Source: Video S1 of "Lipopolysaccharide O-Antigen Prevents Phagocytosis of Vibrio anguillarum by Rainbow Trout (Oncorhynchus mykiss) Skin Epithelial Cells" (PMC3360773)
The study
The authors isolate motile epithelial cells from the scales of rainbow trout (Oncorhynchus mykiss), add V. anguillarum strains, film the encounters, and test which bacterial surface components affect how the skin cells deal with the bacteria.

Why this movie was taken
It is the wild-type V. anguillarum condition, with no mannose pretreatment, against which other strains are compared. Single panel, grey-scale live-cell microscopy with a 60× oil objective and deconvolution; no fluorescent marker is described. Cells migrated off scales overnight onto poly-L-lysine-coated glass, which is sticky for the highly motile bacteria; bacteria were added at 10^5 per ml. The paper describes a migrating epithelial cell as having a broad, canoe-shaped lamellipodium at the leading edge and a cell body at the back. The methods state recording for 20 min at 30 frames per second, but the real time covered by this 284-frame clip is not given. No clock or scale bar; a text caption is printed at the bottom.

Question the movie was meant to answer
What happens to wild-type bacteria, and to the epithelial cell, when a migrating cell meets them?

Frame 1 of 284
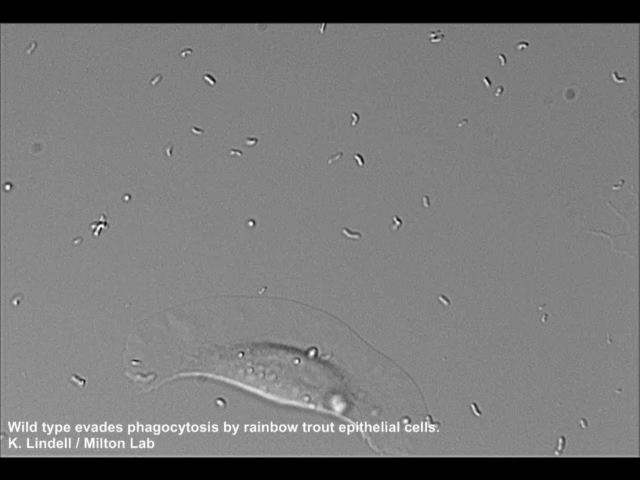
A single trout skin epithelial cell, a keratocyte, is polarised for crawling and faces a lawn of Vibrio anguillarum. Its thin, smooth lamellipodium arcs ahead of a thick cell body that carries granules or vesicles, and the rear margin is bowed and taut between two trailing corners. In fish keratocytes generally, branched actin polymerises at the front and pushes the membrane forward, adhesions grip the glass, and myosin contraction pulls the body along. These cells can also engulf particles they meet, which in skin may help clear microbes from the surface.

The bacteria are short, often curved rods, mostly single, with some pairs, perhaps dividing, and a few clumps. V. anguillarum normally swims with a polar flagellum, but the poly-lysine coating probably holds many of these cells down; one frame cannot show which are stuck.

The encounter is just beginning: one rod lies at the leading edge, and a few rod-like or round bodies overlap the cell's flanks. Whether those are beneath, on top of or inside the cell cannot be told from this view. The test is whether the advancing front internalises bacteria and carries them toward the cell body, pushes them aside, or passes over or under them. The printed caption claims evasion, which the coming frames must support.

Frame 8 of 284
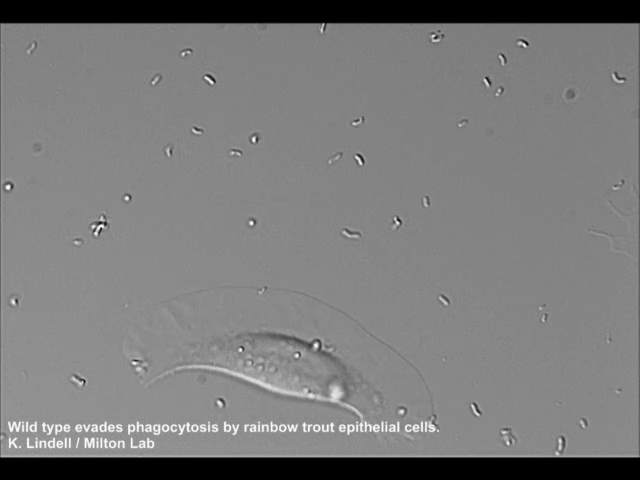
The keratocyte is crawling forward as a unit. Its leading edge advances by less than a bacterial length, the cell body and rear margin follow by a similar amount, and the trailing end on the side nearer the bright rear body draws in. This fits front protrusion, probably driven by actin assembly, balanced by adhesion release and myosin contraction behind.

The lamellipodium has now reached the rod ahead of it and just begun to overlap it. The rod keeps its place on the glass, neither pushed ahead nor swept back, so it is probably stuck there. No cup or ruffle is visible around it, but contact is too recent to judge uptake.

The round body at the front of the cell body and the nearby granules travel with the cell, so they are inside it or attached to it; whether any are bacteria is unclear. Among the free bacteria, most stay put, a few pivot as if tethered, and a new group appears beyond the flank, so the lawn is only partly immobilised.

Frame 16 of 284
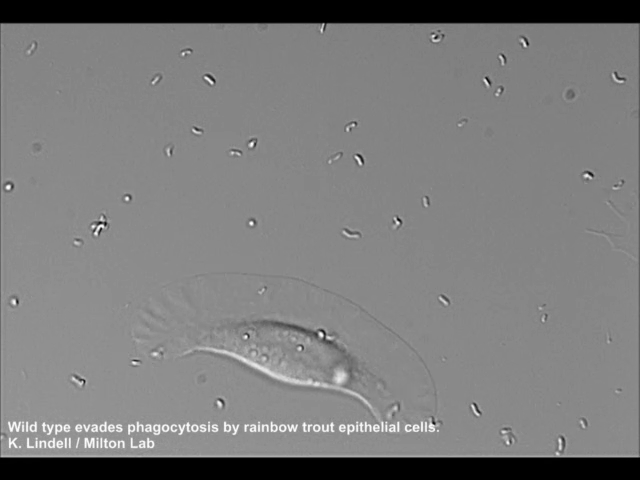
The keratocyte has now run its lamellipodium fully past the first rod without engulfing it. The front lies about a bacterial length beyond the rod, which keeps its place on the glass while the cell slides by, with no cup, ruffle or dent in the edge. A rod carried inside or gripped by the cell should move with it, so this one is probably still stuck to the glass with the thin sheet passing over it. Its final fate depends on the cell body reaching it.

The flank on the side away from the bright rear body retracts, and its trailing corner pulls in sharply. Radial folds deepen there, probably as adhesions release and the sheet buckles under contraction. The bacteria at this corner separate: one is left on the glass outside, while another shifts inward with the margin, so it may be attached to the cell; uptake is not shown.

Over the opposite flank, a round body tips into a clear rod outline, so it is probably a bacterium. It moves about half a bacterial length closer to the bright rear body while the cell advances, so the cell may be drawing it inward. Whether it lies on, under or inside the sheet cannot be told. The body at the front of the cell body still rides along.

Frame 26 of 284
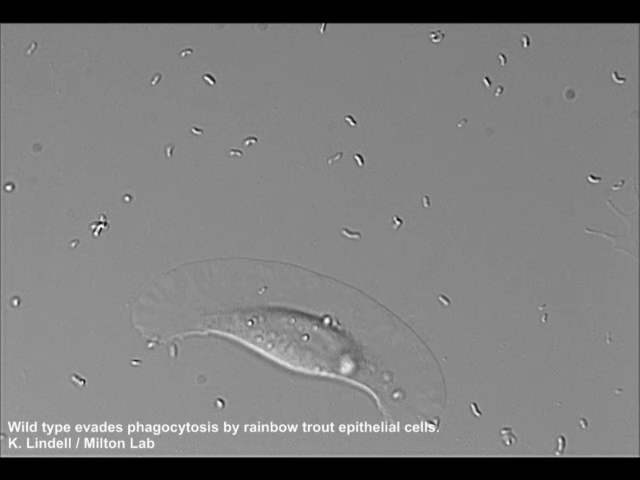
The keratocyte keeps gliding over the first rod rather than taking it in. The lamellipodium has pushed about another bacterial length ahead and the cell body has closed roughly half its distance to the rod, which still lies fixed on the glass with no cup or vacuole around it.

Free-swimming cells escape differently. The round bacterium ahead of the cell, probably a rod standing on end, leaves its spot; a rod then touches the leading edge briefly and is gone, and may be the same bacterium. The edge keeps its smooth arc, so this contact triggers no visible engulfing response.

The folds on the retracting flank flatten as the sheet there broadens, suggesting that tension has eased. A rod now sits just outside that rear margin, either released from the corner group or newly arrived.

Near the opposite corner, the rod-like body does not simply keep pace with the cell. It moves more than half a bacterial length closer to the cell body while switching between rod and round outlines, as a loosely held bacterium would when it tips. This is the direction a captured particle should take, probably carried by rearward flow of the sheet's actin, but nothing shows it enclosed.

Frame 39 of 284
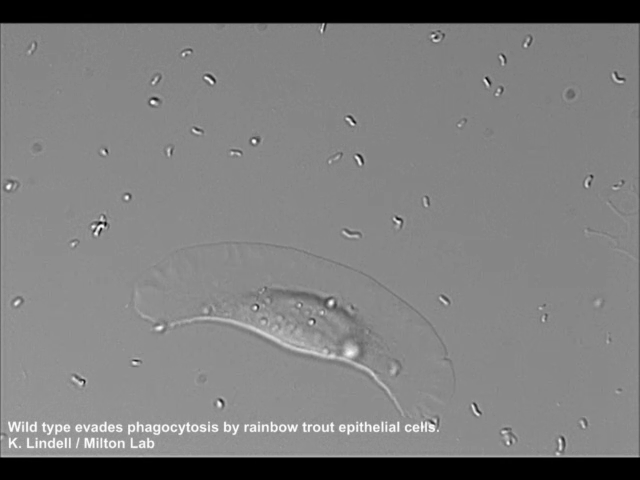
The keratocyte has brought its cell body up to the first rod, and the rod still has not moved. Its fixed place on the glass while lamellipodium, vesicles and cell body advance about a bacterial length argues against internalisation so far; a captured bacterium should ride with the cell. No cup or vacuole surrounds it. The thick body should now be the harder test, since it could dislodge the rod or slide over it.

At the retracted trailing corner, a bacterium is hauled forward with the margin, so it probably adheres to the cell surface or its retraction fibres: attachment without visible uptake. The neighbouring rod left early, probably by swimming off, as the rear margin pulled smooth.

Near the opposite corner, the bacterium drawn in across the flank keeps closing on the cell body and catches up with a fainter body already there. The two overlap and then move as one. This is inward transport of a probable bacterium, unlike anything the first rod does, but surface attachment and uptake look alike in this view. The fainter body may be a vesicle. A small step in the nearby leading edge suggests locally uneven protrusion, with no bacterium visible there.

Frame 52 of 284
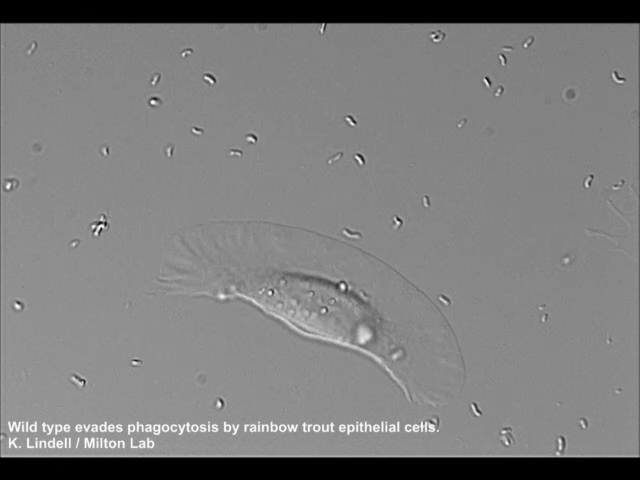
The keratocyte is releasing its trailing corner on the flank away from the bright rear body. Retraction starts slowly, then speeds up: the rear margin tucks in toward the cell body and the sheet beyond buckles into deep radial folds with fine trailing fibres. Actomyosin tension probably overcame the adhesions there, and the pull may be turning the cell toward the opposite flank. The bright corner body moves several bacterial lengths inward with the margin, consistent with a bacterium dragged on the surface, though it now resembles a membrane knot.

The first rod still holds its place while the cell body slides alongside and a nearby granule moves past it. This strengthens the case against capture of that rod. Another rod appears briefly over the lamellipodium and is gone, probably a swimmer passing above or below.

The front regains its smooth arc as the step disappears, and it now reaches the curved bacterium ahead and nears another rod, with no cup at either.

By the opposite corner, the merged body now shows a single rod outline with a dark rim and lies at the end of the cell body. It has come in nearly three bacterial lengths since filming began and advances with the cell, so this bacterium is at least firmly attached and may have been taken up.

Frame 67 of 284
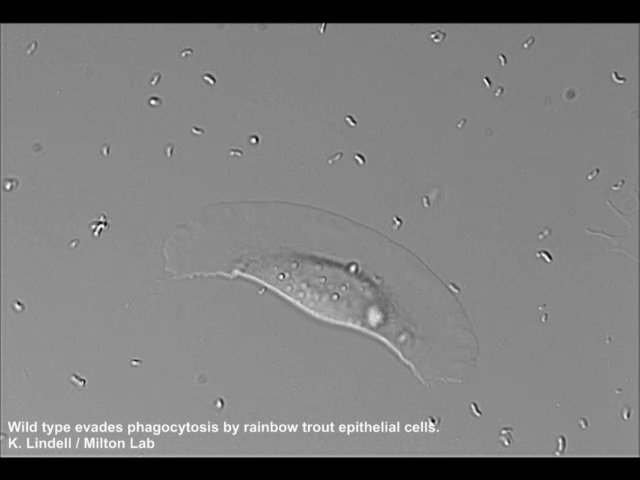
The keratocyte has crawled completely over the first rod and left it behind. The rod kept its place on the glass while the rear margin slid past it, and now lies free just behind the cell. This settles its fate: it was not internalised or dislodged, even by the thick cell body.

The leading edge meets two other bacteria with different outcomes. The curved one stays put as the edge reaches it, turns to lie along the membrane, then abruptly disappears without reappearing deeper in the lamellipodium. It probably detached and swam off; a blurred body just ahead of the cell may be it. The rod farther along the front is shifted forward with the edge, so it is pushed or adheres to the membrane. No cup is visible at either.

The retracted flank spreads smooth again, probably as tension eases after adhesion release. Its bright knot reaches the end of the cell body and stays there as a bright spot in the rear margin. Two rods were plain at this corner earlier, so the knot may still hold a bacterium, but gathered membrane would look much the same. The rod drawn in on the other side now keeps a nearly constant place at the opposite end of the cell body, its inward movement almost finished.

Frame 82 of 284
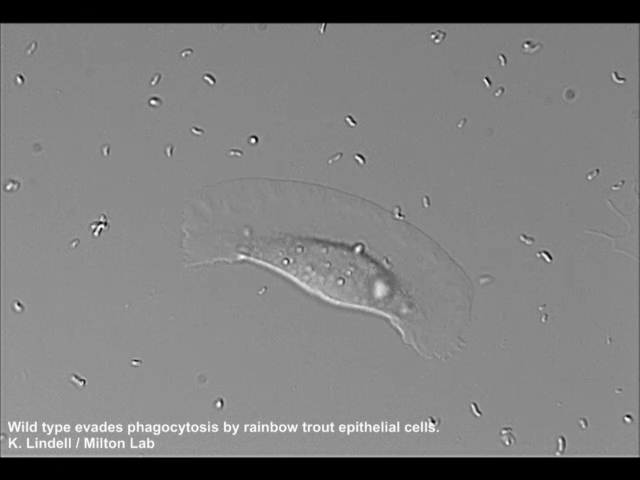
The keratocyte keeps crawling forward while releasing adhesions on the flank nearest the bright rear body. That rear margin kinks, tucks toward the cell body and breaks into folds and short retraction fibres. The opposite trailing corner also draws in, so myosin-driven retraction is probably now acting at both ends rather than only on the side that released earlier.

Bacteria at the front again avoid capture. The rod that had shifted with the edge separates from it and ends up blurred, clear of the membrane, so it probably lifted off the glass. The paired bacteria hold their place when the edge reaches them, then swing more upright against it, so they may be tethered and pivoting or being pushed; no cup forms. The first rod stays behind as the gap widens.

A soft-edged body appears over the lamellipodium in front of the cell body, away from the bright rear body. It could be a bacterium above the cell or a vesicle; no engulfment was seen there.

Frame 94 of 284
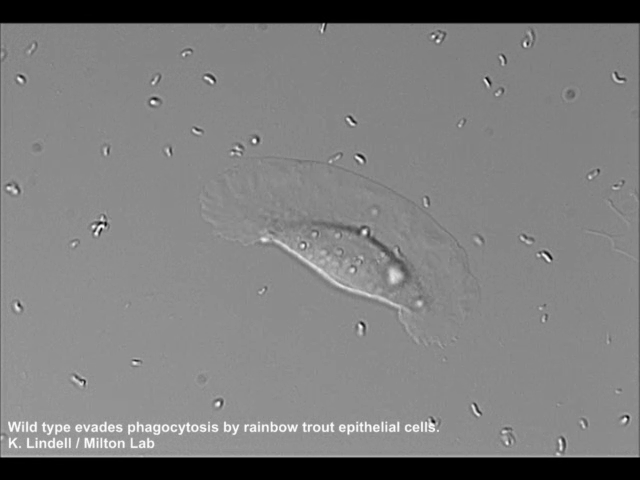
The soft-edged body over the lamellipodium now behaves like a bacterium outside the cell, which weakens my vesicle alternative. It travels forward from beside the cell body, crosses the leading edge and ends up beside a rod on the glass ahead. It probably moved over the cell's upper surface, perhaps using its flagellum, and no cup held it back.

The pair pivoting at the front also vanishes early, without reappearing deeper in the sheet, so it probably swam off. Another rod settles behind the cell and pivots as if tethered. A new faint body over the lamellipodium has no history yet.

The keratocyte keeps advancing and draws in the trailing corner on the flank away from the bright rear body, leaving radial folds. That end of the cell body moves farther than the other, supporting my guess that uneven retraction is turning the cell. Its front now reaches two stationary rods, the next tests of uptake.

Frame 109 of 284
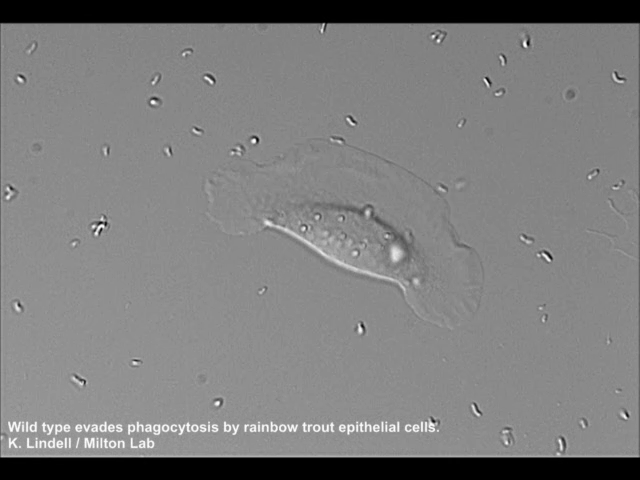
The keratocyte keeps crawling, but its front no longer protrudes evenly. The middle of the lamellipodium advances about a bacterial length while the edge stalls or draws back on either side, leaving a broad central lobe between two notches. Actin assembly is probably losing locally to retraction or membrane tension. A bacterial group sits beside one notch and might hinder it, but no fixed bacterium marks the other. On the flank near the bright rear body, the folded sheet spreads smooth again. That end of the cell body now advances farther, so the turn I proposed is partly reversing.

The two test rods behave differently. One holds its place as the edge reaches it, then vanishes, probably by swimming off. The other swings to lie along the membrane and moves forward with it, as does another rod farther along the front. They are pushed or adhering, and neither passes inward.

The faint body over the lamellipodium does more than flash past. It sharpens, drifts rearward while the cell advances, meets the front margin of the cell body and slides along it toward the bright rear body, where it is lost. It may be a bacterium carried back on the sheet or one swimming close above it; its end is not seen, so uptake is neither shown nor excluded.

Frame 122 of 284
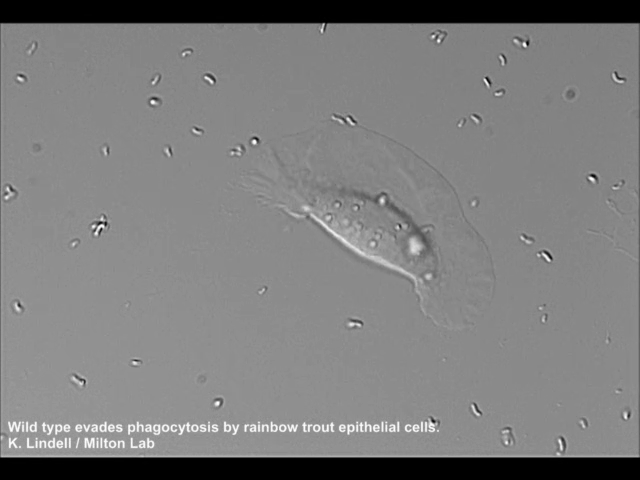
The keratocyte is releasing its trailing corner on the flank away from the bright rear body again. The corner retracts slowly, then quickly, collapsing from a broad sheet into radial folds and short trailing fibres. That end of the cell body moves about twice as far as the other, so the turn I proposed resumes.

The uneven front also recovers. The notch near the bright body fills in, and the other shifts along the edge and flattens into a fold behind a renewed smooth arc. Since it moved away from the stationary bacterial group, my suggestion that the group hindered protrusion is weakened.

One rod still moves forward with the membrane, swinging outward and then flat until it meets a stationary rod, so it is pushed or adheres without passing inward. Farther along, another becomes a blurred body overlapping the sheet, then fades; a bacterium reappears just ahead and may be the same one escaping. A small projection beside the cell body opens into a loop and travels with it, more like a membrane fold than a rod. Within the cell body's outline, a second dark-rimmed body comes into view beside one already there and rides with it. It could be a vesicle coming into focus or a bacterium; no entry was seen.

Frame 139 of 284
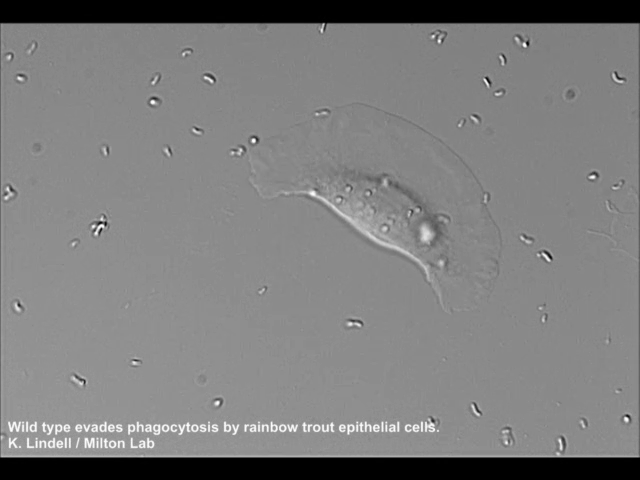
The keratocyte rebuilds the flank it had just pulled in, on the side away from the bright rear body. Its folds flatten quickly and then the sheet fans out more slowly to a smooth margin, leaving faint retraction fibres on the glass. Renewed actin-driven spreading after adhesion release probably explains this repeated cycle. The opposite corner now narrows to a taut point, with folds in the sheet nearby. Both ends of the cell body advance about equally, so the turn I proposed pauses.

Of the two rods that met at the front, one swings outward and holds its place as the membrane edges past it; the other disappears early, with no rod appearing deeper in the sheet, so it probably swam off. Nearer the bright body, a blurred bacterium comes into focus as the edge reaches it, then moves forward with the edge and tips from round to elongated. It is pushed or adheres, perhaps at one pole. The stationary group beside the respread flank remains outside. No cup forms, so contact still yields no visible uptake.

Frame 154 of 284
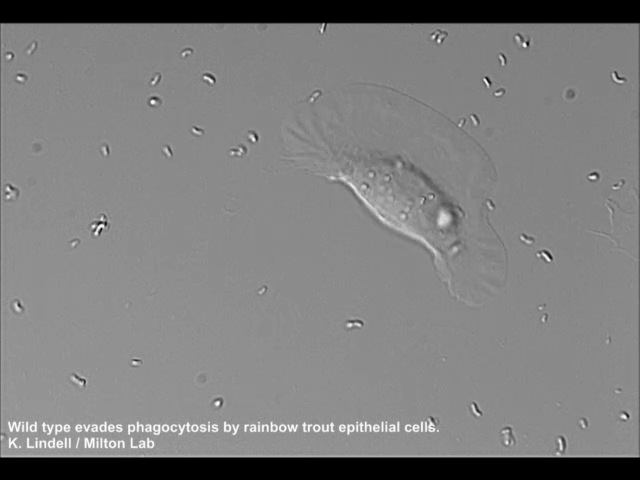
The keratocyte releases the flank it had just rebuilt, away from the bright rear body. That margin creeps inward, then suddenly collapses into radial folds and fine trailing fibres. This repeats the spread-and-release cycle, probably as myosin tension overcomes its adhesions. The bacterium touching that flank pivots but stays on the glass with the neighbouring group, so contact left it free. Both ends of the cell body advance similarly, giving little further turn.

Near the bright body, the leading edge draws in behind a rod to form a notch, while the lobe beyond it protrudes. The rod slides slightly along the front but stays at the notch mouth, outside. It may hinder protrusion locally, but uneven tension could do the same; the membrane does not close around it. The other edge rod, which I thought the membrane was passing, instead moves steadily forward with it, so it is pushed or adheres. The front now meets a stationary rod, again without visible uptake.

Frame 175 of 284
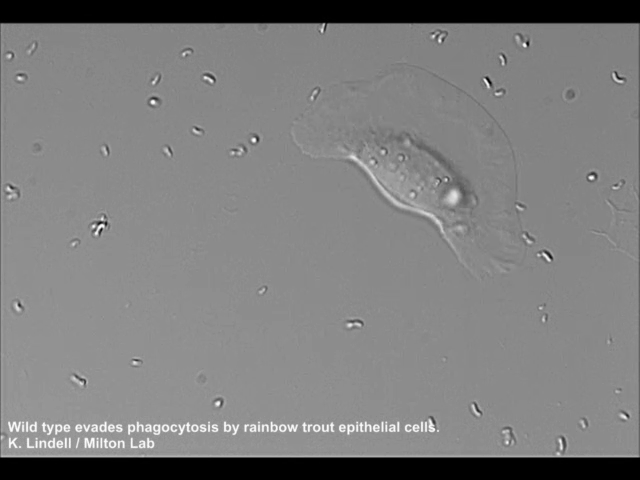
The keratocyte swaps which flank is spreading and which is releasing. The flank away from the bright rear body respreads quickly: its folds flatten and the margin rounds into a smooth fan, probably through renewed actin assembly. The trailing corner near the bright body draws in gradually, then breaks late into folds and short retraction fibres. Both ends of the cell body advance about equally, so there is little turning.

The notch fills back into a smooth edge while its rod stays at the membrane, which weakens my suggestion that the rod hindered protrusion. That rod rides forward, tips end-on and then lies flat again, as if held at one pole or pushed. Of the two rods farther along the front, one disappears early; the other moves with the edge, then vanishes with no rod appearing inside the sheet, so both probably swam off. A rod at the respread flank pivots but keeps its place. No cup forms, and the front now touches another stationary bacterium.

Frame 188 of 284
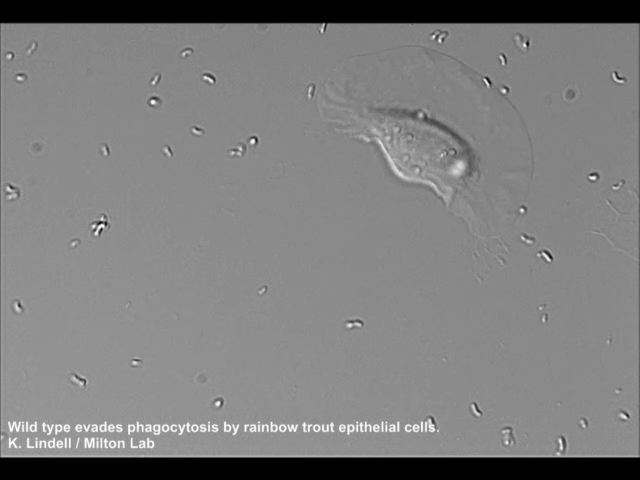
The keratocyte releases its two flanks in sequence, and its cell body recoils with each one. The corner near the bright rear body collapses first into deep radial folds, and that end of the body jumps forward and slightly toward the opposite flank. As that sheet smooths again, leaving fine retraction fibres on the glass, the other flank draws in and buckles, and the body shifts back. This fits a tug-of-war in which adhesions probably fail on one side and myosin tension pulls the body toward the side still gripping.

The rod I described as riding with the edge near the bright body now stays in place and tips end-on, so it is probably tethered to the glass. A rod by the opposite flank pivots and is left outside as that margin retreats. The advancing front reaches two more bacteria: one holds its place as the edge begins to overlap it, while its curved neighbour tips upright. No cup forms. The bodies in or on the cell body still travel with it.

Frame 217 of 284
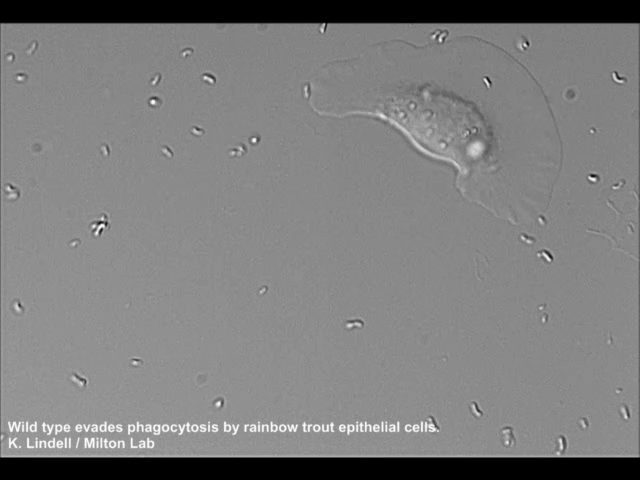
The keratocyte re-spreads both flanks after their releases, and its cell body moves forward fairly evenly. The flank away from the bright rear body fans out first. The other narrows into a folded tail, then abruptly rounds into a smooth lobe, leaving a loop of retraction fibre on the glass. Freed membrane and renewed actin assembly probably rebuild grip on each side in turn.

The bacterium the front had just begun to cover now lies well inside the lamellipodium's outline yet has not moved on the glass, with no cup around it, so the sheet is passing over it as it did the first rod. Its curved neighbour vanishes early, and another rod disappears late after the edge reaches it; both probably swam off. The bacterium near the bright body moves outward with the membrane again, which weakens my tethering reading. At the front, a shallow notch has formed beside a stationary group, which may locally hinder protrusion. Uptake is still not visible.

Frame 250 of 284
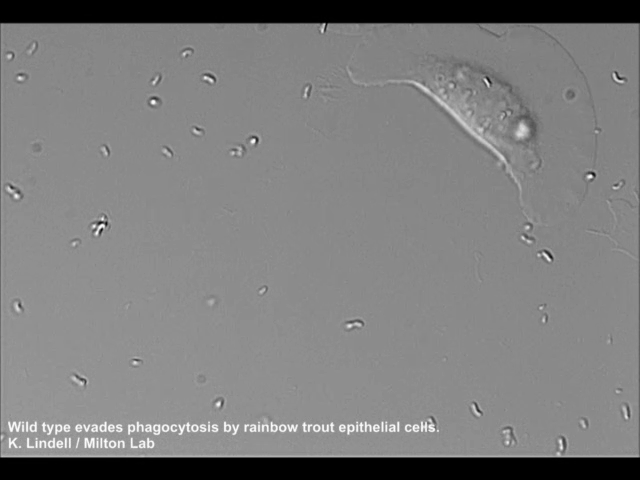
The keratocyte now brings its thick cell body over the second covered rod, repeating the test the first rod passed. That rod holds its place on the glass while the front margin of the body moves past it, whereas the paired bodies within the cell's outline travel forward with the cell. No vacuole is visible, so it is probably being overridden rather than taken in, though it has not yet cleared the rear.

The flank away from the bright body collapses suddenly into folds, then quickly rounds out again. It leaves retraction fibres and the rod at its tip on the glass. Late in the interval the thin margin of another spread sheet, probably a second keratocyte's, reaches this flank. The other flank narrows gradually as its rear margin straightens, probably under myosin tension. The bacterium there shifts inward with that corner, supporting attachment to the cell.

The group beside the front notch vanishes, as does a neighbour, without reappearing inside; they probably swam off. The notch's later shift along the edge weakens the idea that they caused it. Two more bacteria now meet the front.

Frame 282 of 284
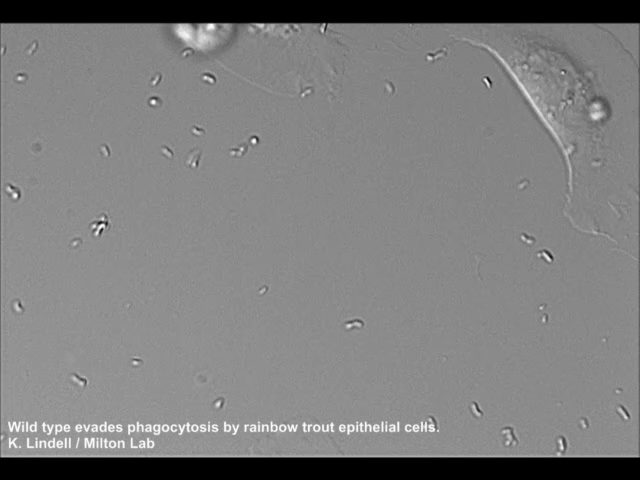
The keratocyte finishes crawling over the second covered rod and leaves it on the glass. The rod never moved as the cell body and rear margin slid past it, so it was overridden, not engulfed.

A second spread cell, probably another keratocyte, meets the flank away from the bright rear body. A dark fold forms where the two sheets touch, then that flank collapses into trailing fibres and its end of the cell body swings forward, resuming the turn. Contact may have helped to trigger this release, but the same flank collapsed earlier without it. A bacterial clump appears abruptly on the rear margin there, is pulled forward two to three bacterial lengths, then is left on the glass: weak, temporary attachment. The opposite flank fans out.

The two bacteria at the front disappear early, probably by swimming off. The curved rod ahead is different: as the flank reaches it a second rod arrives, both are displaced, and one blurred rod then moves across the sheet's outline toward the cell body. It could be above, below or inside. The film then jumps ahead before its last view, so this fate is lost.

Paired bodies still travel with the cell. The overridden rods support evasion, but the inward-moving ones leave uptake possible.

